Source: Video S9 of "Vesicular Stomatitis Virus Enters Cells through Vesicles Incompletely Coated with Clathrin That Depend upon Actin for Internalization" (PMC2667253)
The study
The authors add fluorescently labelled VSV (a bullet-shaped virus, 180 × 70 nm) to live BSC-1 cells, a mammalian cell line, expressing fluorescent clathrin. They follow single virus particles and clathrin at the cell surface by spinning disc confocal microscopy, and test the role of other cell components with tagged proteins, siRNA and drugs.

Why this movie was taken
It is the drug test of actin. The cells were treated with 20 µM cytochalasin D, which inhibits actin assembly, for 10 min before virus was added; imaging began 1 min after virus addition. Red is tomato-tagged clathrin light chain (tom-LCa); blue is VSV (labelled with Alexa Fluor 647 according to the methods). Single panel, overlay of the two channels; a blue circle drawn on the frames marks the virion of interest. The printed clock runs from 00:00:00 to 00:13:54 over 140 frames, about 6 s apart. No scale bar is given.

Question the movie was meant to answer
When actin assembly is inhibited, what happens over time to a single virus particle and to the clathrin signal at its position?

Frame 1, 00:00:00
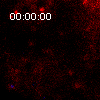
BSC-1 cells take up VSV through clathrin-coated pits. Clathrin triskelions, whose light chains carry the tomato tag here, are recruited by adaptors onto the inner face of the plasma membrane and assemble into a lattice as the membrane bends. Dynamin then cuts the neck, and the coat is stripped off within seconds, so a finished pit normally appears as a clathrin spot that brightens over tens of seconds and abruptly vanishes. A 180-nm-long virion is a tight fit for such a coat, so branched actin growing at the pit might supply extra force. Cytochalasin D caps filament barbed ends, so the movie can separate three steps: virus attachment, clathrin recruitment and internalization.

About a minute after virus addition, the cell has few distinct coats: two bright clathrin spots and several faint ones stand out from a diffuse signal, probably mostly unassembled or out-of-focus clathrin. The brighter haze at one side may be thicker cytoplasm or internal, Golgi-associated clathrin. One clear VSV particle lies near the cell's apparent edge over weak clathrin, without a distinct coat; fainter virus specks are close to noise. No virion is circled yet, and the magnified region contains no clear virus, so the tracked encounter has apparently not begun. One frame cannot show whether any coat is growing or stalled.

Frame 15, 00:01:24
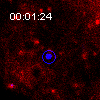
A virion has just reached the cell, so attachment can still occur after cytochalasin D treatment. VSV binds through its glycoprotein G, which other work shows recognises LDL-receptor-family proteins (PMC5847621), a step that needs no actin force. The circled particle is absent at 01:18 and bright and compact at 01:24, as expected for a virion arriving from the medium. A faint, blurred virus signal at 01:12 and a brighter one elsewhere at 01:18 may be the same particle diffusing down toward the focal plane, which would put its landing within the last 6 s. No distinct clathrin spot lies beneath it, so it has apparently not landed in a ready-made coat. Whether it stays bound is not yet shown.

The earlier virion near the cell edge has held its position, and clathrin there has strengthened since about 00:54 into a clear spot, perhaps a coat assembling around it. Clathrin brightens across much of the cell too, probably through focus, so recruitment there is tentative. Other clathrin spots appear and fade, but focus changes prevent reading these as completed pits. A small clathrin-free area is probably a vacuole.

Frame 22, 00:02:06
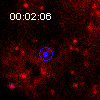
The newly arrived virion stays bound through these 42 s but has not yet nucleated a distinct clathrin coat. It shifts back and forth by short steps with a small net displacement, while the virion at the cell edge barely moves, so whole-field drift is an unlikely cause. The virus is probably diffusing with its receptors in the membrane, not yet anchored by a coat. The faint clathrin overlap at its position flickers no more than the background.

Clathrin still assembles elsewhere after the drug. One spot across the cell from the circled virion strengthens steadily from about 01:30 to 01:54 and persists. Another, just outside the circle, is visible until 01:54 and gone by 02:00 while other spots remain, so a focus change is less likely; it may be an ordinary pit that finished and uncoated, or an abortive one. The edge virion keeps its clathrin spot throughout, which strengthens the case for a coat there, though uptake is not shown.

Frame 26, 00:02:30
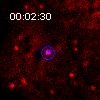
The cell has begun assembling clathrin at the circled virion, about a minute after it landed, so coat initiation apparently does not need new actin assembly. Clathrin is only a weak fleck over the virus at 02:06 and 02:12, becomes distinct at 02:18 and is strongest at 02:30. The surrounding clathrin does not brighten with it, so focus is an unlikely cause. No distinct clathrin spot is seen moving in, which favours a coat nucleating beneath the virus over capture by a ready-made pit; adaptors are probably recruiting triskelions there. The virion still takes small steps and the clathrin stays with it, as expected if the young coat is coupled to the virus through the membrane.

The edge virion has kept its clathrin for over a minute, with no sign of uncoating; this is not yet long enough to call it stalled. Elsewhere, one clathrin spot strengthens while others fade, so coats still turn over.

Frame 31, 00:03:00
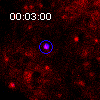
The cell is holding a clathrin coat at the circled virion. Clathrin stays with the virus in every frame, about 42 s after it first became distinct, but varies without a clear further rise, looking slightly weaker at 03:00. The lattice may be near its final size or still growing slowly. In other work, VSV-containing pits take longer to finish than ordinary ones, so this coat is not yet overdue, and nothing shows internalization. Virus and clathrin shift together, most noticeably between 02:54 and 03:00, while the edge virion stays put. This supports their coupling, probably on mobile membrane, though movement alone cannot show whether the pit has pinched off.

Small coats still turn over. One spot across the cell is clear at 02:36 and gone by 02:42; another near the lower cell edge brightens to 02:42, then fades by 03:00. These look like pits finishing or aborting, although focus may contribute. The edge virion has kept its clathrin for over 90 s, making a slow or stalled coat there more plausible.

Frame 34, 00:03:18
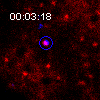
The cell keeps its coat on the circled virion, where clathrin recovers from a dip at 03:06 to about the level it held at 02:36–02:48, one minute after the coat became distinct. The dip comes as virus and coat travel fastest, so movement or a small height change may explain it better than loss and regrowth of lattice; further growth is not yet shown. Over 02:42–03:18 the pair moves more than two of its own widths while neighbouring clathrin spots barely move, then slows. The coat therefore travels with this virion, rather than the whole cell surface shifting. Clathrin lies slightly to one side of the virus, which could mean a partial coat, although channel misalignment could do the same.

The edge virion has lost most of its clathrin: bright at 03:06, about half at 03:12 and weaker still at 03:18, while faint virus stays in place. That coat had been distinct for at least 100 s, so it now looks less like a stall. It may be uncoating after uptake, or an abortive coat, but the virus dims too, so a local focus change remains possible.

A blurred virus signal near the circled virion at 03:18 is probably another particle approaching; binding is not shown.

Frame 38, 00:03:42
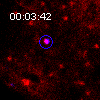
The cell is keeping the clathrin coat on the circled virion, about 84 s after it became distinct. Clathrin varies only modestly over 03:24–03:42, weakest at 03:36 and back up at 03:42, without a clear further rise, so the lattice may be approaching its full size. It remains coupled to the virus through small shared steps, and nothing indicates uncoating. This is still compatible with a slow, normal VSV pit as well as with a stall.

The edge virion persists with little clathrin, and the virus is somewhat clearer by 03:36–03:42 without a matching return of its coat. This makes focus a weaker explanation for the loss, but uptake and abortion remain indistinguishable.

Near that edge, a clathrin structure becomes larger and irregular as it shifts toward the edge. It is probably a clathrin-bearing endosome or clustered coats rather than one ordinary pit. The blurred virus near the circled virion is gone by 03:24, so it apparently did not bind.

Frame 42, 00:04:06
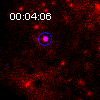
The cell is adding more clathrin to the coat on the circled virion, about 108 s after the coat became distinct. The signal over 03:48–04:06 averages about a fifth above that of the preceding interval, while clathrin spots without virus show no matching rise; the true gain may be larger because the overlap is too bright to show all of it. The lattice is therefore probably still growing, beyond the usual lifetime of a small pit, with no sign of uncoating. Virus and coat still take shared steps, and clathrin stays biased to the same side. That constant offset fits channel misalignment, though a partial coat remains possible. The coat has not yet lasted long enough to call it arrested.

Elsewhere, one clathrin spot stays bright to 03:54, weakens at 04:00 and is almost gone at 04:06 while others persist, as expected if a pit finished or aborted. Another, near the circled virion, drifts toward it and becomes more distinct, but the two stay separate.

The edge virion is last seen faintly at 03:48. It may have moved out of focus, inside or outside the cell, or detached, so its uptake remains unproven. A different faint virus speck, already present at 03:48, persists farther along that side.

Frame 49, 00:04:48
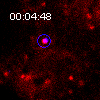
The cell has built the circled virion's coat up further and still holds it 150 s after it became distinct, while coats elsewhere come and go. Clathrin over 04:12–04:48 averages about a third more than at 03:24–03:42 and roughly three times a typical clathrin spot in this cell, so the coat is large, and it now varies around a level rather than climbing steadily. In untreated cells, published VSV-containing pits last about 90 s by clathrin, up to about two minutes (PMC2947997), so this one is becoming slow, though not yet far beyond the normal spread. If the lattice has reached its limit around the long particle, the missing step is probably actin-assisted membrane bending or neck closure.

The contrast with small coats is informative. The clathrin spot near the virion fades at 04:18 and is gone by 04:24; another between it and the lower cell edge vanishes between 04:18 and 04:24. These fit pits finishing or aborting. A faint spot farther along brightens into a distinct coat by 04:48, so assembly continues.

A new clathrin spot lies beside the faint virus near the edge, but does not overlap it. The irregular edge structure keeps changing shape, consistent with endosomes or clustered coats.

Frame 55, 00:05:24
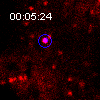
The cell still holds clathrin on the circled virion, now about three minutes after the coat became distinct. The signal varies only slightly, with no sustained growth or uncoating, so the delay is becoming a stronger sign of a stall. A pit held up before scission would look like this, because the coat normally comes off only after the neck is cut. A vesicle slow to uncoat is possible but less likely.

Coat assembly itself continues. One spot near the lower cell edge grows from faint at 04:48 to bright at 05:24, another across the cell builds from about 05:12, and a small one appears beside the virion at 05:12 and persists separately. An older spot across the cell is lost by 05:18. Clathrin supply is therefore unlikely to be limiting at the virion.

The irregular edge structure keeps reshaping, probably as endosomes or clustered coats. The faint virus nearby is nearly lost after 05:00, without convincing clathrin overlap.

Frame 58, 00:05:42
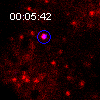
The cell still holds clathrin on the circled virion, about 3.4 minutes after the coat became distinct, so the case for a stall before scission strengthens slowly. Its signal flickers without a sustained loss, so nothing indicates uncoating.

The virion and its coat shift together by 05:36. Several nearby coats move in roughly the same direction, while coats farther along the lower edge move less. This looks like the local cell surface shifting, probably as the drug-weakened cortex deforms, and fits a pit still attached to the membrane, though a vesicle just beneath could be carried along too.

Ordinary coats keep turning over. The small spot beside the virion, first seen at 05:12, weakens at 05:30 and is lost by 05:42, so it lasted only about 30 s, as a short-lived or abortive pit might. Two spots on the virion's other side become more distinct, so coat assembly is still possible close to the stalled virus. The irregular edge structure keeps rearranging.

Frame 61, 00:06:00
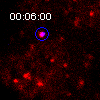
The cell still holds clathrin on the circled virion, about 3.7 minutes after the coat became distinct, and the signal reaches its highest level of the encounter so far at 05:54 as the pair shifts together. The coat has now outlasted many of its neighbours and grown well past them, so an arrest after most of the lattice has formed but before scission looks increasingly likely, although the fluorescence cannot show whether the neck is still open.

Two small coats on one side of the virion fade at 05:48 and are lost by 05:54; one between the virion and the lower cell edge stays distinct until 05:54 and is gone at 06:00. Some are probably pits finishing or aborting, though the paired loss could be a local focus change.

The irregular edge structure draws from separate pieces into a compact body, then spreads again. A spot beside it weakens by 05:54, and a bright one appears slightly displaced at 06:00, too fast for ordinary coat growth; clathrin-bearing endosomes moving through focus would explain both.

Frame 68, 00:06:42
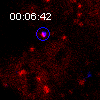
The cell still holds clathrin on the circled virion, now about 4.4 minutes after the coat became distinct, so a stall before scission remains the best reading. Clathrin declines unevenly and by 06:42 is about a quarter to a third below its level at 06:00, while the virus dims much less. The decline takes tens of seconds and leaves a compact coat, unlike the rapid loss expected on uncoating; the haze around the virion fades too, so focus or bleaching probably contributes, though some triskelion loss is possible.

Ordinary coats keep turning over nearby: of two between the virion and the lower cell edge, one is lost between 06:12 and 06:24 and the other by 06:30, while another beside the virion strengthens by 06:12 and persists. Assembly and loss are therefore still possible when this virus-containing coat is not released.

The large clathrin bodies near the edge approach each other until 06:12, then appear as separate, shifting pieces. Such mobility favours endosomes, probably moving on microtubules, over clustered surface pits. Diffuse virus signals appear briefly near the circle at 06:06 and across the cell at 06:42, probably unbound particles passing; neither shows attachment.

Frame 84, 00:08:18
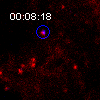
The cell still holds clathrin on the circled virion at 08:18, six minutes after the coat became distinct and well beyond the usual lifetime of a VSV pit. Clathrin recovers by 07:24, so the earlier weakening was not uncoating. Between 07:48 and 08:06, however, clathrin loses about two fifths of its signal while the virus loses about a fifth. That is too fast for bleaching alone; a local height change or partial loss of triskelions could explain it, and a compact coat remains. The pit is probably arrested before scission: without actin assembly, the membrane around this long particle may not be drawn in far enough for dynamin to cut the neck.

Coats elsewhere still turn over. One between the virion and the lower edge fades by 07:12 and is lost by 07:30; another across the cell emerges about 07:30 and brightens through 08:18.

The large clathrin bodies near the edge keep changing shape and position, fitting mobile endosomes. From about 07:24 a faint virus signal stays with one of them and moves with it in most frames, so a particle is probably associated with it, inside an endosome or in another surface coat; uptake is not shown. A second faint virus sits at the cell edge over weak clathrin until about 07:54. Several blurred virus signals pass, one touching the circle at 06:48, without binding.

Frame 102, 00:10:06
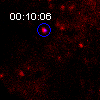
The cell still holds clathrin on the circled virion almost eight minutes after that coat became distinct, which strongly supports an arrested pit. Clathrin stays at roughly the reduced level it had at 08:18 until about 09:48, then rises by nearly half to a bright, compact signal at 10:06. The virus instead fades steadily and does not brighten with it, so virus bleaching is likely, and a simple return to focus explains the clathrin rise poorly. Exchange or addition of triskelions on a persistent lattice could cause it, although one brief rise is weak evidence. Whether the neck is open remains unresolved.

Ordinary coats still turn over. One near the lower cell edge is faint at 09:12, bright at 09:30 and lost by 09:48; two others appear near the virion by 09:48 and persist. The block therefore does not affect all clathrin structures equally.

The large clathrin bodies bunch at 08:36, separate, and are mostly lost by 09:48, probably as endosomes move out of focus. Faint virus stays with the one that remains in most frames, which supports a real association without proving uptake. Diffuse virus signals at 08:36 and 08:54 are gone by 09:12, fitting unbound particles or aggregates.

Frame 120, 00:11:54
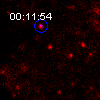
The cell still holds the clathrin coat on the circled virion more than nine and a half minutes after it formed, so the pit remains apparently arrested before scission. Clathrin and virus both weaken by 11:00 and recover by 11:18, the virus only briefly. Several coats across the cell are also lost by 10:42, and many spots and the haze brighten together at 11:12, so focus probably contributes, although partial triskelion exchange cannot be excluded. The pair shifts together again.

The best contrast is a nearby coat with no visible virus: clathrin is faint there at 11:00, distinct at 11:18 and bright by 11:36. The focus change accounts for part of this, but the spot brightens more than its neighbours, so the cell can probably still build a coat in well under a minute close to the stalled one. Clathrin assembly itself is therefore not blocked, as the virion's own coat already showed.

The lower-edge clathrin body stays bright from 10:48 to 11:18, falls to less than half by 11:30 and is mostly gone by 11:54, as a coat disassembling or an endosome leaving focus could be. Diffuse virus beyond the circled virion at 10:42 and 11:18 does not persist, so no new attachment is shown.

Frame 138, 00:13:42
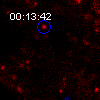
The cell still holds clathrin on the circled virion at 13:42, more than 11 minutes after the coat became distinct, so actin inhibition has apparently left this pit arrested before scission. Virus and clathrin both look weaker by 13:24–13:42, but clathrin remains compact over the virus, so nothing shows the abrupt uncoating expected after release. The virus-driven coat probably formed far enough to hold the particle, but lacks the actin force to finish drawing membrane around it and narrow the neck for dynamin.

The nearby virus-free coat that assembled around 11:18 fades unevenly as it drifts, and is nearly gone by 13:24, after roughly two minutes. Two neighbours are lost or weakened at about the same time and the surrounding haze dims, so a local focus or surface-height change may contribute; these are not secure examples of uptake. Diffuse virus near the lower field at 13:42 is probably unbound. One virion, without an untreated comparison or neck marker here, cannot prove the block alone.

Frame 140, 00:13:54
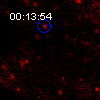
The cell still holds clathrin on the circled virion when the movie ends, about 11.6 minutes after that coat became distinct and 12.5 minutes after the virus landed. Clathrin weakens between 13:42 and 13:54 but remains beside and partly over the virus. Several earlier dips recovered at least in part, and the virus itself has faded to about a tenth of its early signal, so this one does not establish uncoating; the recording stops before it could be followed. The diffuse virus near the lower field is gone by 13:48, which supports an unbound particle passing.

For this virion, cytochalasin D spared attachment and clathrin recruitment, but no release of the coat followed. The likeliest reading is that the lattice formed around part of the long particle and then stalled, because without actin assembly the membrane could not be drawn in far enough for dynamin to cut the neck. In other work with a different actin inhibitor, full-length VSV was likewise held in coats for about ten minutes while virus-free pits and a shorter viral particle were unaffected (PMC2947997). Coats without visible virus came and went here meanwhile, so the need for actin may depend on cargo size. An open neck is inferred from the persistent coat, not seen.

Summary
BSC-1 cells take up VSV by assembling clathrin on the inner face of the membrane beneath the bound particle. The membrane bends, dynamin cuts the neck, and the coat is then stripped off. Here cytochalasin D blocks actin assembly. The circled virion landed between 01:18 and 01:24 on membrane without a distinct coat and moved in short steps, probably with its receptors. Clathrin became distinct beneath it at 02:18, about a minute later, so the cell probably nucleated a new coat there. Clathrin rose to a first level by 02:36–02:48, then again from about 03:48 to its highest at 05:54, when it exceeded most virus-free spots severalfold. It fell unevenly afterwards, including a loss of about two fifths around 08:00, but a compact coat stayed with the virus until the movie ended at 13:54, about 11.6 minutes after it became distinct. Clathrin spots without visible virus meanwhile appeared and disappeared, usually within two minutes. The likeliest reading is that the virus-containing pit stalled after most of its coat had formed, before scission.

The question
With actin assembly inhibited, this virion still attached and acquired clathrin, but the coat was not released during the recording. Clathrin was absent at landing (01:24), distinct at 02:18, strongest at 05:54, about half of that at 08:18, and still beside and partly over the virus at 13:54. In the study's untreated Video S2, coats on three circled virions lasted only about 60–70 s, then disappeared within seconds while the virus stayed visible. The movie answers clearly for the time course at this virion, although both signals are weak at the end. The gradual fading resembles that of virions held in pits by the dynamin inhibitor dynasore (Video S4), so bleaching probably explains much of it. The movie answers only partly for mechanism: failed scission is inferred from persistent clathrin, since no neck or internalization marker is shown. One virion cannot establish that actin loss caused the arrest, but other work with latrunculin B agrees: trapped VSV kept its coat for about ten minutes, while virus-free pits were unaffected (PMC2947997).

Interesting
1. A second virion near the cell edge lost its clathrin between 03:06 and 03:24, after at least 100 s with a coat, while faint virus remained until 03:48. The coat may have aborted, or some uptake may escape the drug; latrunculin B reduced VSV uptake by more than 75%, not to zero (PMC2947997). Confidence is low because the virus signal also varied. Acid-quenching surface virus labelled with a pH-sensitive dye would distinguish them.

2. The circled virion's clathrin and virus signals did not simply fade together. Clathrin fell more than virus around 08:00, then rose briefly at 10:06 while the virus did not. Triskelions may leave and rejoin a stalled lattice, but local height changes are possible, and a general focus change at 11:12 contributed to the later recovery. Confidence is low. Photobleaching the coat, with a constant membrane reference, would test exchange.

3. Clathrin stayed on the same side of the virion from about 02:36 to 13:54. This could be a partial coat leaving one end exposed, as electron microscopy shows for VSV (PMC2947997). However, the edge virion shows an offset in the same direction, which favours channel misalignment. Confidence is low. Two-colour bead registration, then correlative electron microscopy, would settle it and show whether the neck is open.

